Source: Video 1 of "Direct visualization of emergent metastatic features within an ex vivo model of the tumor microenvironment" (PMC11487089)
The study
The authors built the 3MIC, a culture chamber open to fresh medium on one side only. A monolayer of "consumer" cells on the chamber's top coverslip uses up oxygen and nutrients, so conditions vary with distance from the opening. Small tumor spheroids sit below in a collagen-based matrix and can be imaged anywhere along the gradient.

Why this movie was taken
It is part of the basic description of tumor spheroids in the chamber. The spheroids are Lung KP cells, from a mouse lung adenocarcinoma model (KRAS G12D, loss of TP53). Left panel ("Well-nurtured"): a spheroid close to the opening. Right panel ("Ischemia"): a spheroid in the ischemic region, away from the opening. The images are greyscale, apparently transmitted light (the caption does not say), with no fluorescent marker shown. One frame every 15 min; the printed clock (hours:minutes) runs from 00:00 to 70:30; the caption gives 72 h. No scale bar is visible in the frames seen.

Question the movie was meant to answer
How do the shape, outline and size of a tumor spheroid behave over about three days at each of the two chamber positions?

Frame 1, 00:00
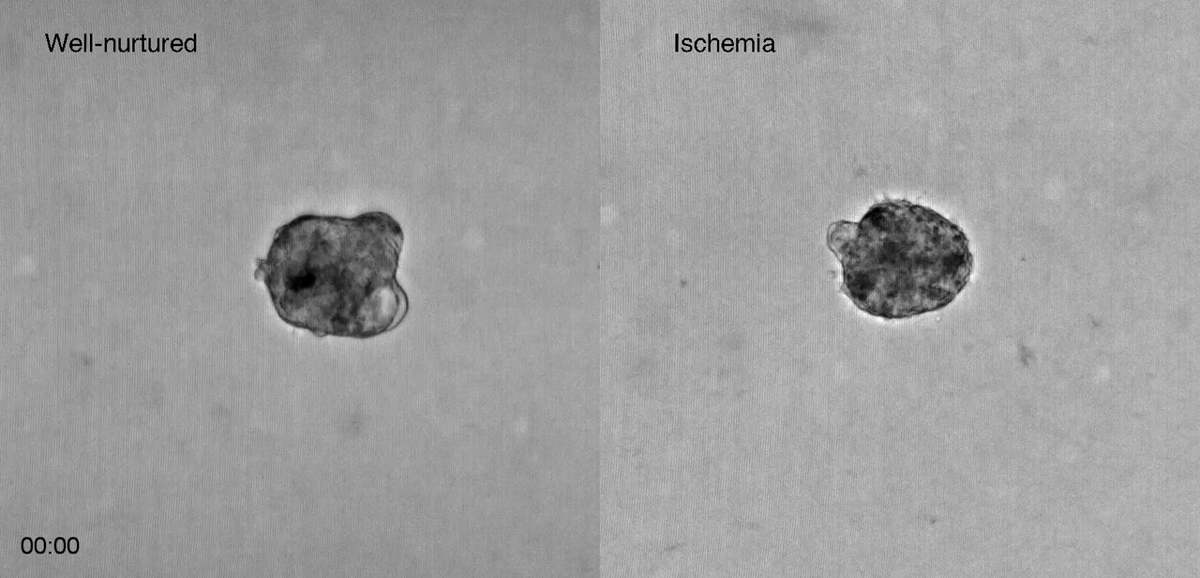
Each spheroid is a cluster of KRAS G12D, p53-null lung adenocarcinoma cells held together by cell-cell adhesion and embedded in a collagen-based matrix. These cells carry a constant growth signal and lack a major brake on division and trigger of death, so what limits them is largely supply, plus their grip on neighbours and matrix. Consumer cells overhead deplete oxygen and nutrients with distance from the opening, and metabolic waste such as lactic acid probably builds up there too. The movie asks whether the same kind of tumor stays cohesive and grows, or loosens and spreads, at the two ends of that gradient.

At the start both tumors are compact, nearly equal in projected area, and have no cells clearly detached into the matrix. The well-nurtured spheroid is lobed, with a mostly smooth margin suggesting tightly joined outer cells, though one small tuft already projects on the side away from its bulge. Its clear, thin-walled bulge may be a fluid-filled cavity, and its dense inner patch could be packed or dying cells. The ischemic spheroid is rounder and more granular, with one translucent bulge and fine, short projections along its edge, possibly early protrusions probing the collagen. A single frame cannot tell whether these differences reflect ischemia or ordinary variation between spheroids.

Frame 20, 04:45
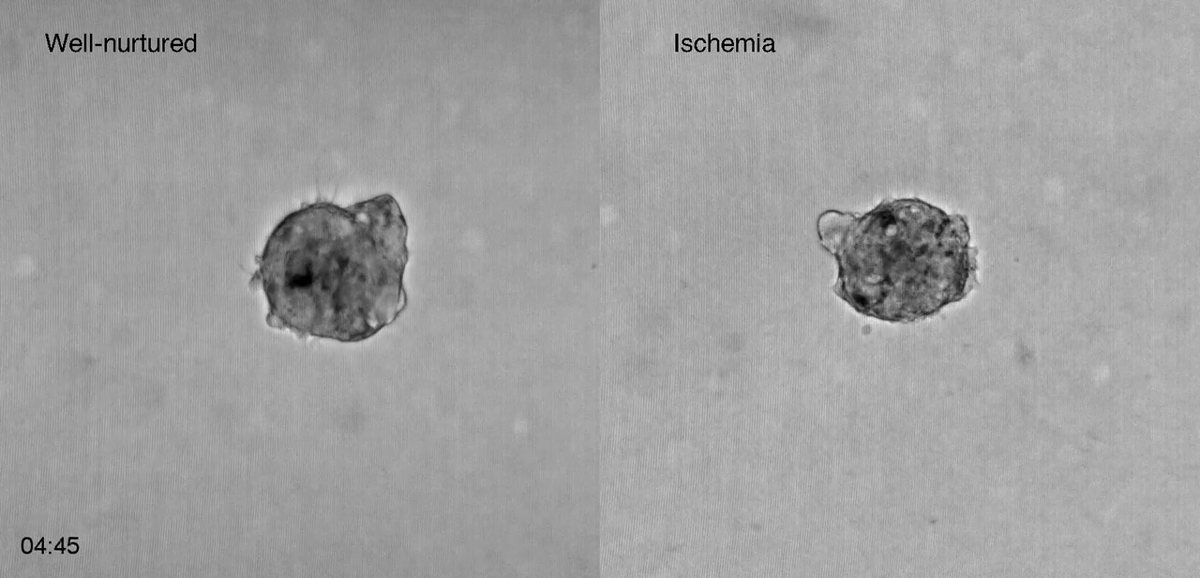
Both tumors are remodelling their surfaces while staying cohesive. In the well-nurtured spheroid, the clear bulge shrinks steadily to a thin remnant as the main body rounds up. Its fluid may have drained, or neighbouring cells may have closed over the space. The neighbouring lobe on the same flank becomes more pointed, and from about 02:30 outer cells carry fine spikes that lengthen by 04:45. These are probably actin-based protrusions gripping collagen, though fibres pulled taut by the cells could look similar. This tumor's outline already covers about one-sixth more area; five hours is short for much division, so spreading, swelling or rearrangement probably contributes.

The ischemic spheroid's translucent bulge swells outward and clears, consistent with fluid accumulation or a large bleb from a stressed cell. Below it, a pointed flap extends by 02:30 and is withdrawn by 04:00, an early failed probe. On the far margin thin translucent flaps spread from about 04:00. The dense body itself barely changes in size.

Since the well-nurtured tumor has spikes too, projections are not specific to ischemia. No cell has clearly migrated away from either tumor.

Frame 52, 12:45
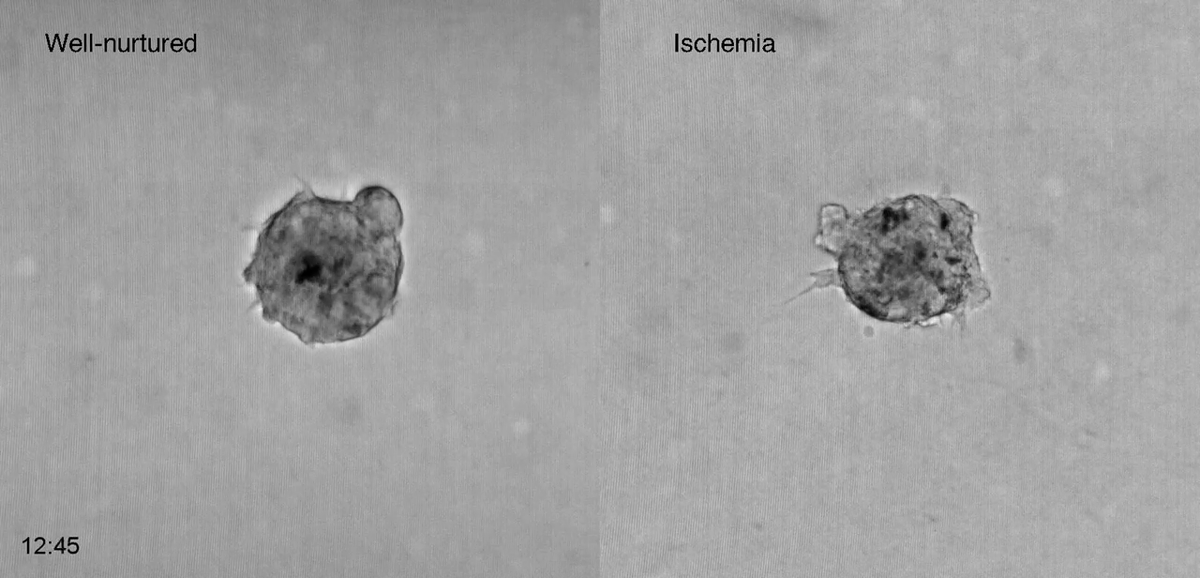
The two tumors now diverge at their edges: the ischemic one sends cells or cell extensions into the matrix, while the well-nurtured one mostly rounds up its surface. From about 08:00 a thin process emerges from the ischemic margin below the bulge, and by 08:45 it is already long and forked. By 10:00 it is a tapering arm with a broad base, and it persists, forked again, at 12:45. This looks like an actin-driven protrusion pulling on collagen, perhaps from a leader cell. On the opposite side, the thin translucent flaps already present widen into spread cells or lamellae. Hypoxia and acidity weaken cell-cell adhesion in other tumor models, but one spheroid cannot prove that cause.

The ischemic bulge turns granular by 10:00, then shrinks and becomes angular. Having lasted hours, it is unlikely to be a single ordinary bleb, which usually retracts within minutes; a remodelling or dying cell is possible.

In the well-nurtured tumor, the pointed lobe becomes a smooth knob, probably under cortical tension, and its small clear spaces fade. Its spikes stay short. Its outline now covers about a quarter more area than at the start; the ischemic outline has grown somewhat less, partly through its thin flaps. No cell has clearly detached.

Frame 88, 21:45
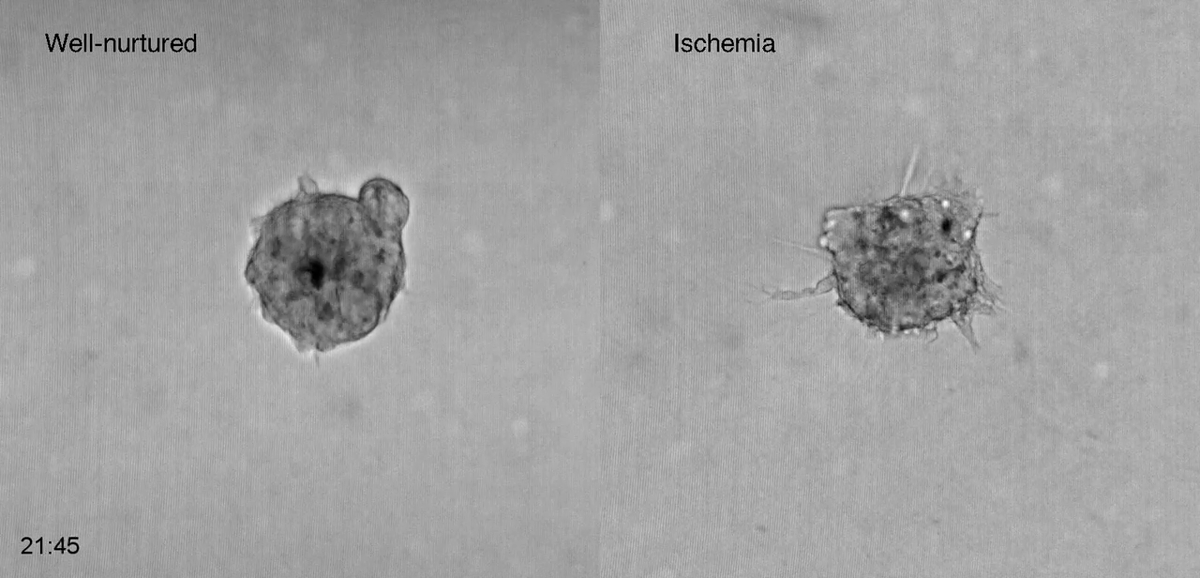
The ischemic tumor is now protruding on several sides, with its outer cells repeatedly testing the matrix. Its earlier arm shortens to a stub by 15:45, then regrows into a longer, forked process by 21:45. That cycle suits actin-driven extension with adhesions that fail and re-form, rather than steady escape. Pointed protrusions lengthen at the opposite margin, and a straight, thin process appears by 18:45 and lengthens by 20:15; it could instead be collagen aligned by cell pulling. The body becomes more angular, probably because these anchored sites carry traction. The former bulge flattens into the main margin by 21:45, which favours remodelling over loss of a dying cell. Small refractile spots accumulate from about 17:15, possibly vacuoles or dying cells.

The well-nurtured tumor also protrudes, but its spikes lengthen near 18:45 and largely withdraw by 21:45, while its knob persists. Both bodies keep enlarging, each now covering about two-fifths more area than at the start, through division, spreading or both. Neither tumor has clearly released a cell.

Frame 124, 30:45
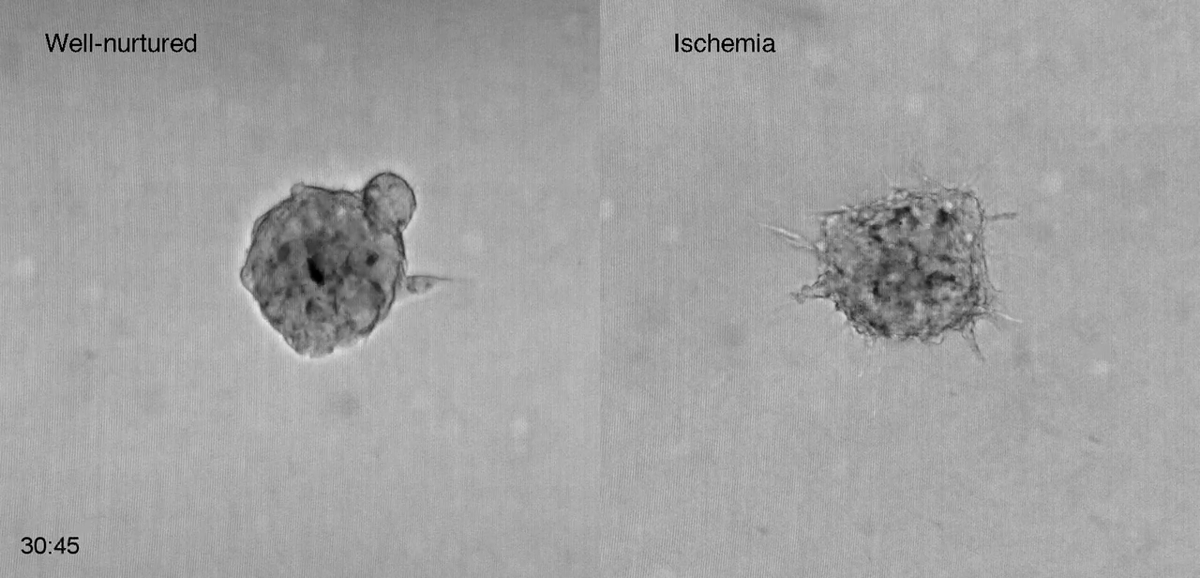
The well-nurtured tumor now produces the clearest candidate for an emigrating cell, so invasion is not exclusive to the ischemic one. A small spike at its margin below the knob appears by 23:15, broadens, branches by 26:15, and by 27:45 has become a spindle-shaped body with a long, thin leading process. At 30:45 it sits mostly outside the tumor, joined at a narrow neck. This suggests mesenchymal-type movement, in which leading-edge adhesions pull the cell forward, but separation is not yet clear. A second point, near the opposite pole from the knob, sharpens until 27:45 and then retracts. The knob rounds and its neck narrows.

The ischemic tumor keeps exchanging protrusions: its long arm shortens to a stub while a neighbouring straight process strengthens. The straight process at its top collapses into refractile beads near 23:45 and is gone by 26:00, which fits a retracting cell extension better than aligned collagen. Its body stays angular, probably from continuing traction. Most refractile spots fade, weakening the idea of accumulating dead cells. Both tumors keep enlarging steadily and now cover about half again their starting area.

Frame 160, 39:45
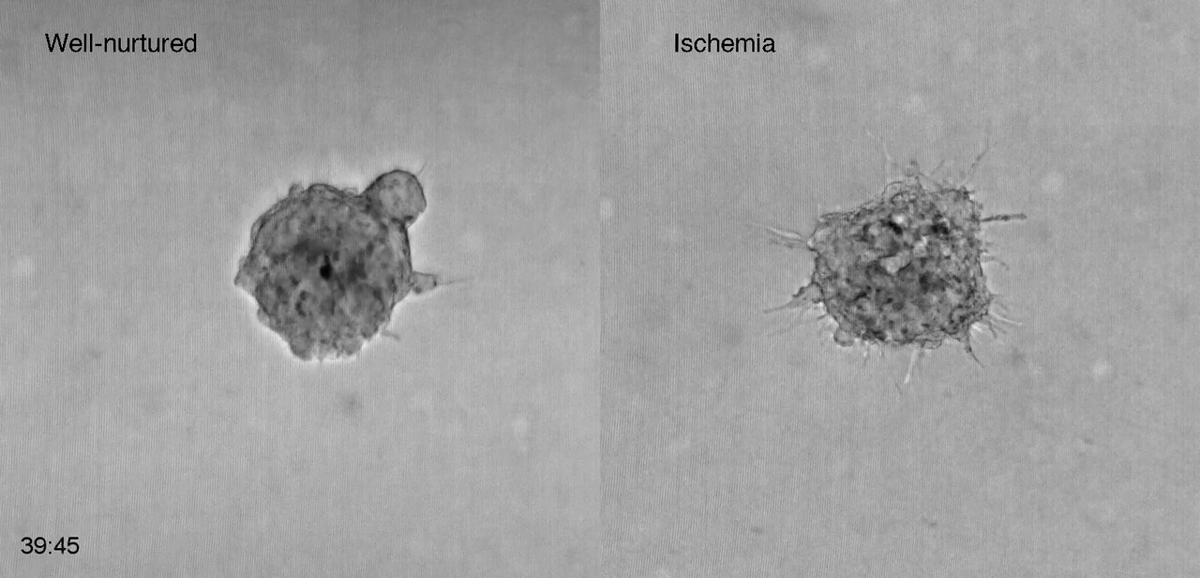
The ischemic tumor moves from a few competing arms to protrusion around nearly its whole margin. Its outer cells extend fine processes into the matrix, most clearly from about 36:45. The top margin sprouts several long ones, the stubby arm regrows and forks, and a new process appears at the lower margin by 38:15. The body becomes less angular, perhaps because traction is now spread over more anchoring sites, and a pale pocket opens near its centre by 38:15, possibly fluid between loosening cells. Low oxygen or acidity could be driving this, but the movie does not measure either.

The well-nurtured tumor's candidate emigrant stalls: its body broadens against the margin and stays attached, while its leading process persists. This weakens the earlier idea of imminent escape; its adhesion to neighbours probably balances its forward pull. Another spike near the lower pole grows by 35:15 and withdraws by 39:45, while fine processes appear on the knob. The margin becomes scalloped as outer cells bulge individually, suggesting local changes in cell tension or adhesion. The ischemic outline now expands faster, to about three-quarters above its starting area against three-fifths for the well-nurtured one, helped by its spreading edge. Neither visibly releases a cell.

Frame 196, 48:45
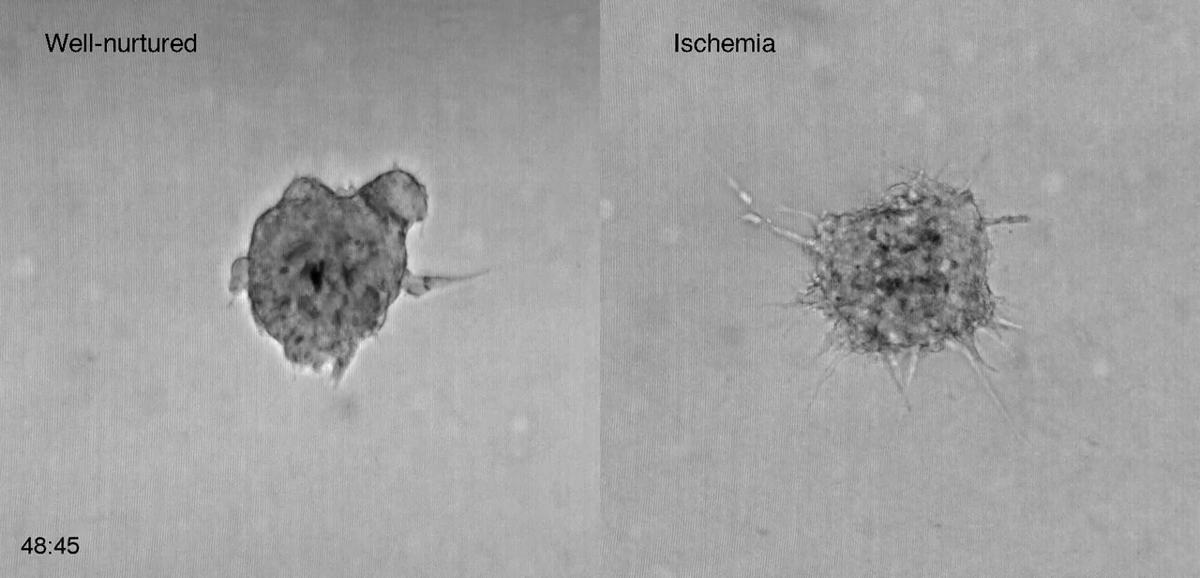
The ischemic tumor now produces its strongest candidate for cell escape. The process at its upper-left shoulder swells into a refractile body by 43:15. By 44:15 this body has narrowed at the rear and pulled clear of the margin, and over the next hour its forward process lengthens while a thin strand still trails to the tumor. Near 47:00 that link thickens, and a second refractile body follows along it. By 48:45 the two bodies are separate, with the outer one ahead on the same line. This fits a leader cell pulling through collagen with a second behind, but pinched-off cell fragments remain possible. Processes on the lower margin lengthen while those on top shorten, so outward pull is becoming concentrated at fewer sites.

The well-nurtured tumor's would-be emigrant stays anchored, though its leading process lengthens. Lower-pole spikes extend and retract, and one thickens into a wedge. Outer cells bulge into a new dome beside the knob and a rounded bud on the opposite flank, probably through local growth or weakened adhesion. Both tumors keep enlarging gradually, each now covering roughly three-quarters or more above its starting area.

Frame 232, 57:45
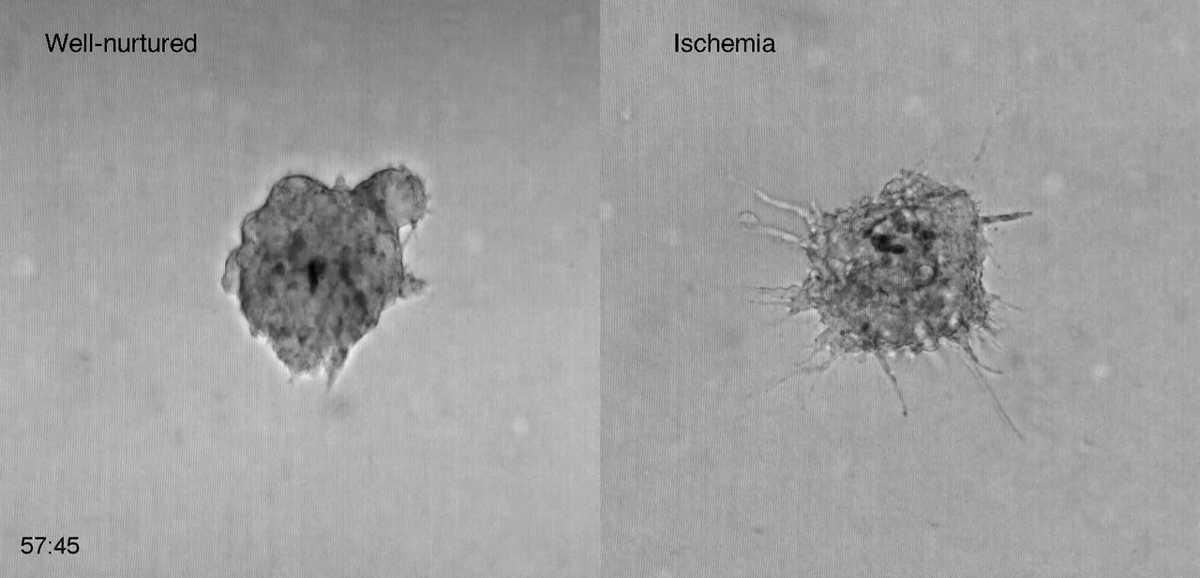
The ischemic tumor now appears to release a cell. The outer refractile body is free of its arm by 49:00 and advances along the same line in steps: a thin front reaches ahead, the rear draws up behind it, and the cycle repeats, covering about half a tumor diameter by 51:15. It then slows, fades as it leaves focus near 53:30, and almost stops after 54:45. Stepwise extension and rear retraction favour a motile cell over a drifting fragment, although its identity and viability remain unproven. The second body stays where it is and rounds into a clear-centred bulb while its arm pulls back from it. A lower process reaches about three-fifths of a tumor diameter by 51:00, then draws back a little and thickens. Dense patches gather inside the body from 51:45, perhaps through packing or cell death, and a small, pale, round compartment forms beneath them by 57:45.

The well-nurtured tumor's would-be emigrant withdraws its leading process to a stub, mostly after 54:45, probably because its front adhesions failed. Spikes on the underside of the knob meet the flank by about 57:30 and form a strand across the cleft, so tumor cells also grip one another. The dome broadens and the opposite flank fills out around the bud.

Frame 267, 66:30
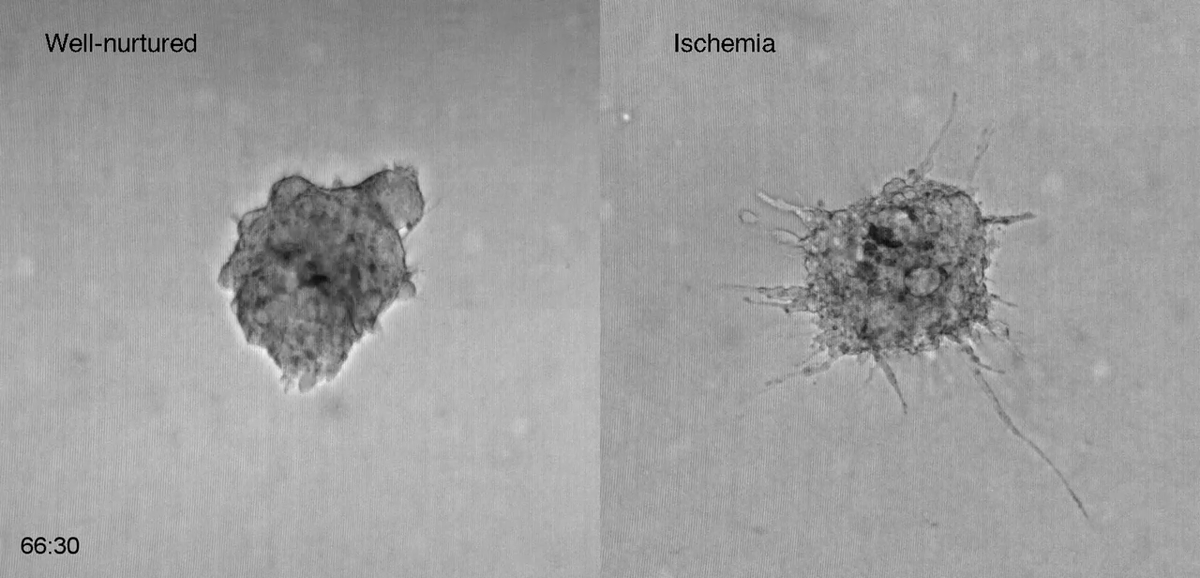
The ischemic tumor now concentrates its outward reach in a few very long processes, while the well-nurtured tumor's protrusions are withdrawn. The ischemic lower process advances in a burst between about 61:15 and 63:15, then more slowly, doubling to about one tumor diameter while staying attached. Sustained actin- and microtubule-supported extension is likely, perhaps along a collagen track; its beaded, slender shape shows no obvious cell body following. Another process lengthens at the top from about 63:00. The bulb's arm shrinks to a stub, leaving the bulb stranded and rounded. Inside, the pale compartment widens, and a larger one with a curved rim lies beside it from 60:45 to 62:45 before fading.

The released body barely moves and becomes a small, refractile spot, which weakens my earlier reading of a motile, viable cell; it may be rounded, dying or a fragment.

In the well-nurtured tumor, rounded clear blebs bulge from the flank beside the dome at 60:15 and are gone by 62:00, a brief surface event rather than cell loss. Lower spikes extend, peak near 60:45 and retract, leaving rounded bumps. The would-be emigrant sharpens until about 62:45, then rounds. The dense inner patch turns from upright to crosswise, mostly around 61:30, suggesting that inner cells rearrange within a cohesive rim.

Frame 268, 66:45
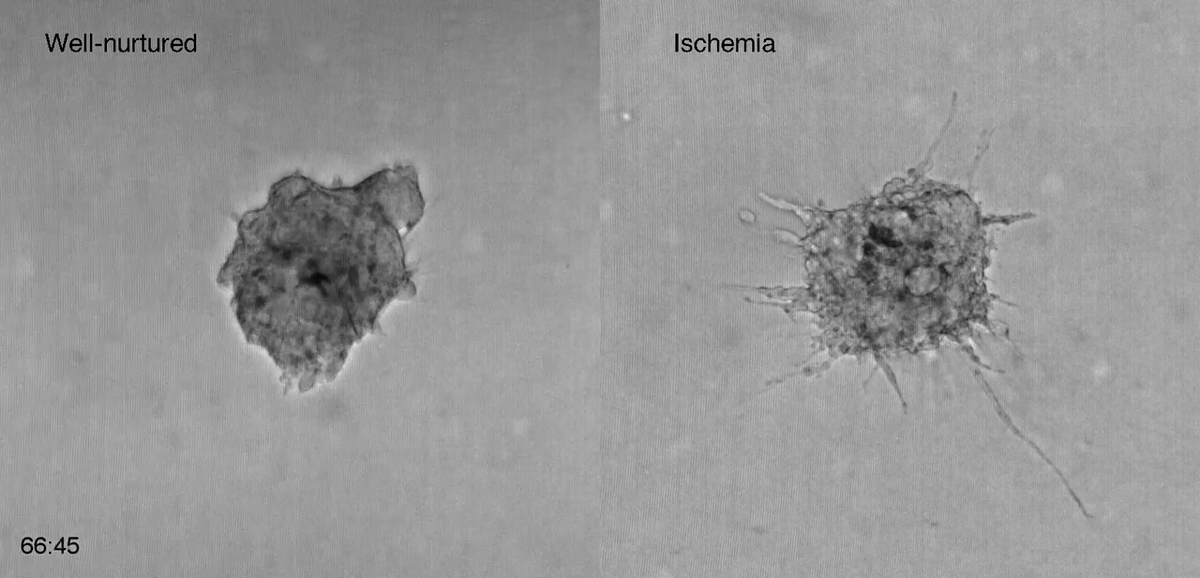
Neither tumor visibly changes its behaviour in these 15 minutes, so the contrast between them holds. The ischemic tumor keeps its long lower process at full reach; the tip advances only by a tiny step and turns slightly sideways. The process neither retracts nor buckles, so it is probably held by adhesions to collagen or by a stable internal cytoskeleton, and its earlier rapid extension has given way to slow creep. The other processes also keep their lengths. The stranded bulb loses a short tail that pointed toward its arm, but one frame cannot separate retraction from a thin strand leaving focus.

The well-nurtured tumor keeps its knob, rounded former emigrant and blunt lower bumps, which suggests that its outer cells remain joined. Its dense inner patch shifts only slightly, so the inner rearrangement noted earlier is slow on this timescale. Its darker look matches a dimmer background and is not evidence of compaction or cell death.

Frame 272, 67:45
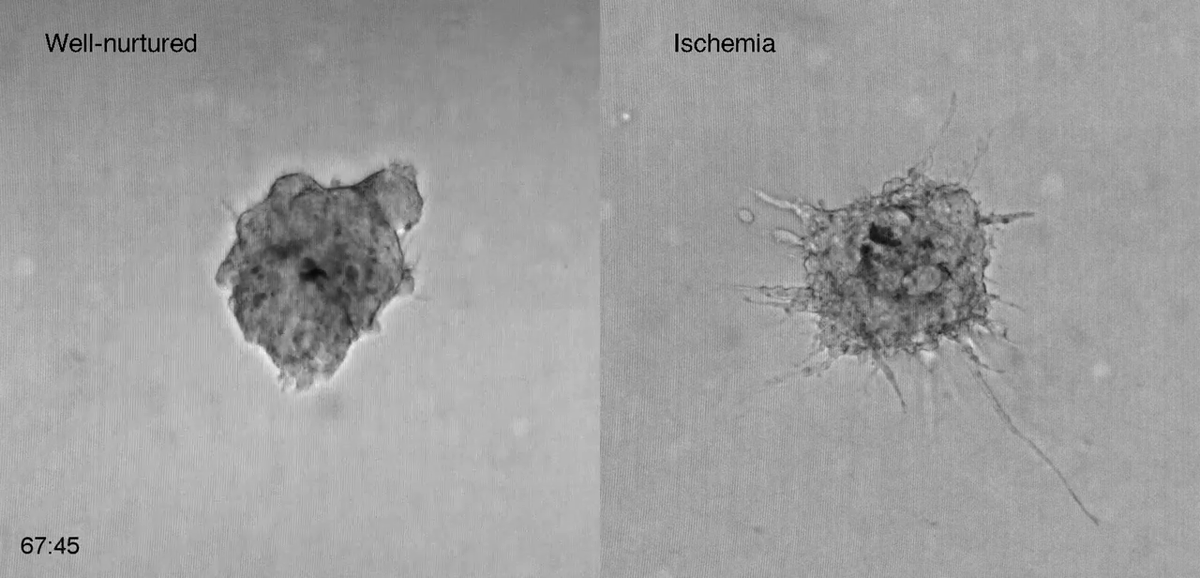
The ischemic tumor's longest process still creeps forward. Its tip advances by only a few percent of the tumor's diameter while its base stays attached. Extension is slow, probably because new tip adhesions and cytoskeletal assembly only slightly outpace pullback or matrix resistance. The other main processes roughly keep their reach, and the bulb stays stranded beyond its withdrawn arm without moving off, so it gives no new sign of active migration.

The well-nurtured tumor's edge remains active but reaches only a short way. The former emigrant changes from a rounded bump to a more angular one, and a tuft of fine processes just above it, already there before this interval, persists, probably as actin-based probes. A small wedge farther down sharpens until 67:30, then blunts, while the lower bumps partly merge into the margin. The outer cells therefore still test the matrix without loosening from their neighbours.

